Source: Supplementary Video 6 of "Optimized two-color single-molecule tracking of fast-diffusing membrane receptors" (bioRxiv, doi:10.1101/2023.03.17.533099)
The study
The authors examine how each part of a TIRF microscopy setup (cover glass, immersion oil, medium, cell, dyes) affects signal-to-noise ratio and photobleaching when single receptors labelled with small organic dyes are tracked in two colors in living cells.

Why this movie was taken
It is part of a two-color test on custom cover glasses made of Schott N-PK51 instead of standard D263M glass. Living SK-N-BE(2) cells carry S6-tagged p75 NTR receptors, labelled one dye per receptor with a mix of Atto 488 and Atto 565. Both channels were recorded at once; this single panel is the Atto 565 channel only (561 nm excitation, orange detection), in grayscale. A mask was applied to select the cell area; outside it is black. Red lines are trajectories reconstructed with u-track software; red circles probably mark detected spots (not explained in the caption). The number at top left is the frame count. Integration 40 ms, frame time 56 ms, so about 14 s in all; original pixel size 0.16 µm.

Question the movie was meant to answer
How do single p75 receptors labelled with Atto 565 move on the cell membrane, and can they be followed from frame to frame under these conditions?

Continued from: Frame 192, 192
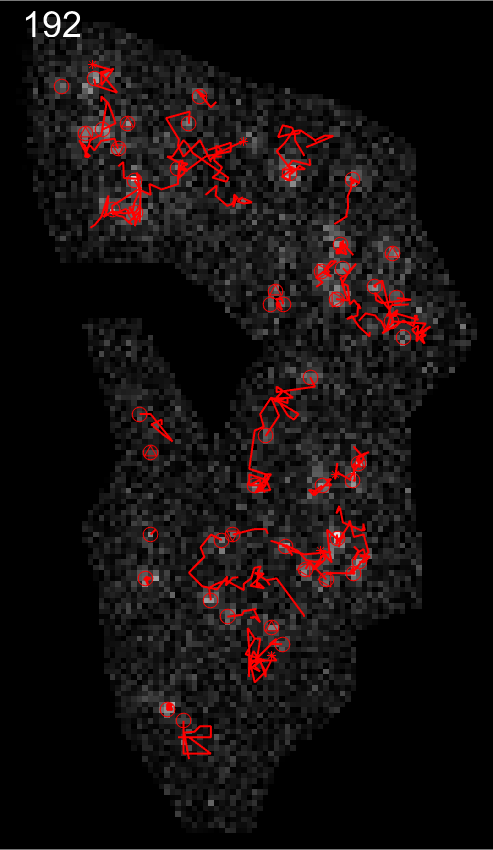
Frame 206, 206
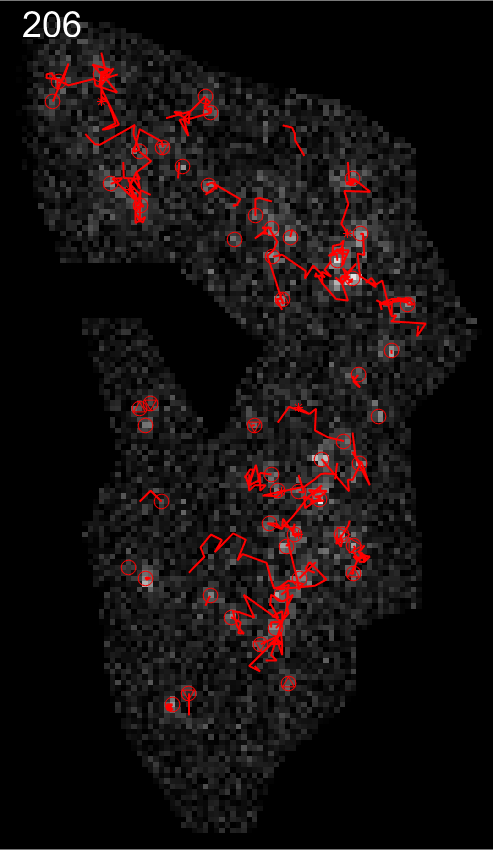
The p75 NTR receptors keep diffusing over this 0.8 s, while the two immobile candidates along the left edge stay within about a pixel. A detection beside the lower one appears, shifts and is lost within the same time, so free and still signals coexist there; tethering and stuck dye remain inseparable. A third still signal, at the outer side of the right central membrane, keeps its place for the first 0.4 s before its path ends.

In the right central membrane, about 2 µm above the site of the earlier patch, a haze brightens for roughly 0.2 s and then dims as detections separate. This fits brief encounters or membrane nearing the glass. The right bulge stays bright for much of the interval and ends with two bright spots about 0.8 µm apart, so receptors keep occupying that place without clearly forming one stable cluster.

Beside the notch, long links disappear while a compact tangle remains, suggesting a slow receptor that had been wrongly joined to distant ones. In the left arm, followed paths give way to three close detections, probably fragmented tracks or arrivals.

About fifty detections remain after 11.5 s, as many as at the start. Fresh receptors diffusing in could be masking some bleaching.

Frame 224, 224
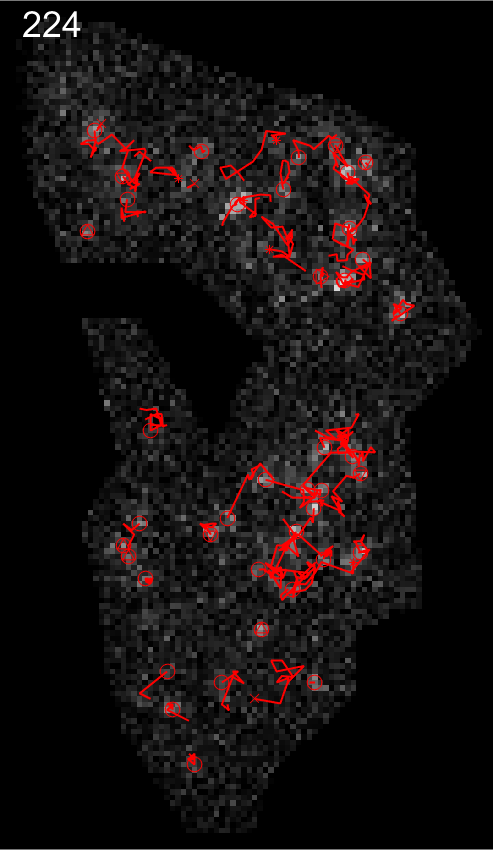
The p75 NTR receptors keep diffusing over this 1.0 s, but the membrane joining the right bulge to the right central membrane empties. It has about two detections at a time at first and almost none by the end, and its glow sinks close to bare-glass level, while the membrane above and below stays bright. Bleaching would not spare the neighbours, so this patch probably lifted away from the glass, or lost its receptors by chance.

Both immobile candidates along the left edge stay within about a pixel. A neighbour's path runs into the lower one, although its detection barely moves, so this looks like a linking error rather than release. A third, dimmer spot nearer the lower tip appears to hold its place for about 0.7 s.

In the lower central membrane, criss-crossing links build into a ring about 1.7 µm across, with several detections around it at once, so several neighbouring receptors swapping identities are likelier than one confined molecule. In the upper lobe, a bright signal lingers within about half a micrometre for half a second. One left-arm path and one at the tip of the right bulge stay compact, suggesting slow receptors. About forty detections remain, so bleaching is still unproven.

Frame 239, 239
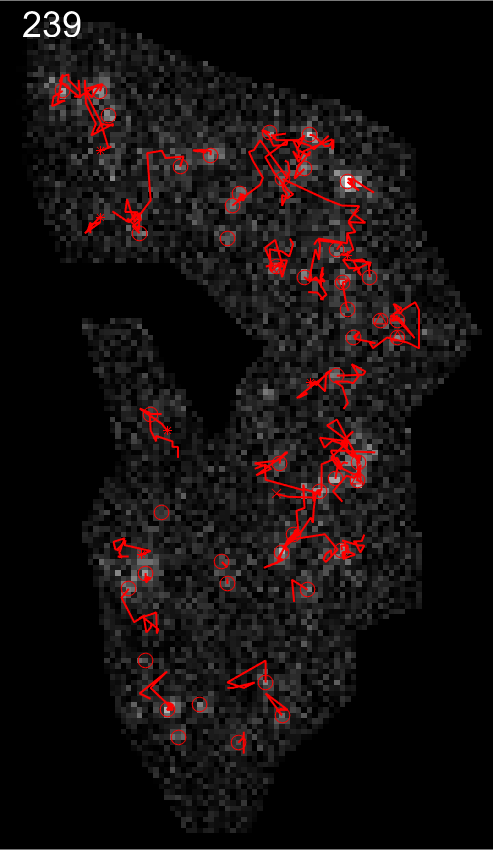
The p75 NTR receptors keep diffusing over this 0.8 s, and the emptied membrane below the right bulge refills: almost without detections at first, it holds about three or four from roughly 0.3 s on, as its glow returns. Receptors diffusing in from either side, or membrane settling back toward the glass, would both fit. By contrast, the site on the lower side of the upper lobe, so often bright before, stays dim throughout.

The third still spot, near the lower tip, proves temporary. It holds its place for about the first half second, then is lost within roughly 0.2 s without visible drift. Bleaching of one dye fits, but a detection appears less than a micrometre away by the end, so release or missed detection remains possible. The other two left-edge candidates hold within about a pixel, while beside the upper one a mobile neighbour brightens, dims and brightens again.

The ring in the lower central membrane vanishes mainly because its links age out of the display, so it decides nothing about confinement. At the right bulge, the path I called compact spreads over more than a micrometre, so any slow phase there was brief, or tracks have merged. About forty-five detections remain after 13 s, without clear bleaching.

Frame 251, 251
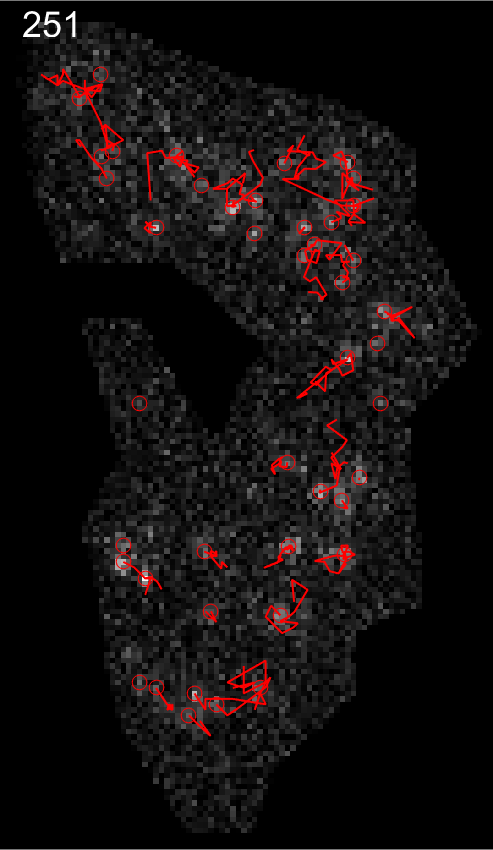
The p75 NTR receptors keep diffusing over this 0.7 s, and both immobile candidates along the left edge persist almost to the end. The lower one stays bright at the same place until the very last frame, when it dims and its path jumps about 0.8 µm to a faint neighbour. It has flickered and returned before, so one dark frame cannot tell a blink from bleaching or release, and tethering and stuck dye remain inseparable. The upper candidate stays near its place while mobile neighbours brighten beside it.

In the upper right membrane, a bright spot separates into dimmer detections within about 0.2 s, another probable brief encounter or clearing of overlap. Along the lobe's lower side, a haze builds over about 0.3 s and is only partly gone at the end, perhaps membrane nearing the glass. A long link farther left breaks, leaving a compact signal below.

About forty-five detections remain after 14 s, close to the number at the start, and the cell's overall glow has not fallen. Receptors stay followable, mostly briefly, though newcomers may mask bleaching.

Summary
P75 NTR floats in the plasma membrane and signals through partners it recruits, so its motion helps determine whom it meets. In the adherent membrane of this cell, detected receptors wandered along irregular paths throughout the roughly 14 s, typically stepping about 0.2 µm per frame, as expected for thermal diffusion in a crowded bilayer. Mobility looked uneven. Many receptors covered micrometres, while others lingered: the lower side of the upper lobe stayed bright for the first 5 s, then brightened and faded repeatedly and was dim after about 12.5 s. Two signals on the lower left edge kept their place within about a camera pixel, the lower from about 2 s with flicker, the upper from about 5 s, both almost to the end; a third, in the right central membrane, did so from about 6 to 11 s. Bright patches flared on the right bulge and in the central membrane, mostly for fractions of a second, giving no clear evidence of lasting clusters. The membrane below the right bulge filled to about seven detections near 5 s, emptied almost completely near 12.5 s and refilled. Detections varied around 48 and the cell's overall glow did not fall, although arriving receptors could hide bleaching. Paths are drawn for only about their last 1.1 s, so a vanishing tangle or link is not by itself evidence of release or of a wrong link.

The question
The movie answers it partly. Receptors labelled with Atto 565 can be detected and linked over many frames: no paths exist at clock 1, but paths are widespread at 78, 123, 192 and 251, with similar detection numbers at start and end. Motion looks mostly diffusive, mixed with slow or temporarily confined phases; other tracking in this cell line found mainly Brownian motion at about 0.7 µm²/s (PMC11082114). Most unbroken runs last under about half a second, and crowding, dim spots and long links make individual identities uncertain. The movie cannot separate tethered receptors from stuck dye and, with one channel and no standard-glass comparison, cannot show receptor pairing or a benefit of N-PK51.

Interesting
1. The stillest signals (lower left edge, 123–239; right central membrane, 109–192) may not be moving receptors. Dye adhering to glass is unavoidable in this kind of labelling (PMC7426934), and the bare glass beside this cell carries similarly bright fixed spots, enough to expect one or two under it. Confidence that they are fixed is high; that they are receptors, low. Test with dye on cells lacking the tag, and actin or clathrin co-imaging.

2. Bright patches flare on the right bulge (about 3 and 10–11 s) and in the lower and right central membrane (about 6 and 9 s). Receptors may meet briefly, or membrane or vesicles may near the glass. Confidence is moderate that they recur, low for encounters. A membrane dye, intensity-step analysis and the Atto 488 channel would help separate these.

3. Visible receptors shift between regions while the total stays steady: the membrane below the right bulge empties and refills (206–239), and the lower left part dims by about half by 12 s as the right central part brightens. Local membrane–glass distance or chance diffusion could do this. Confidence is moderate for the shift, low for cause. Test by imaging membrane height.

4. The left arm seems sparse, with about zero to three detections, but its visible membrane is only about a micrometre wide, so per area it is no sparser than the cell body. Its receptors step slightly farther along the arm than across it, as in a narrow channel. Confidence is moderate. Test by photobleaching the arm and measuring refilling.

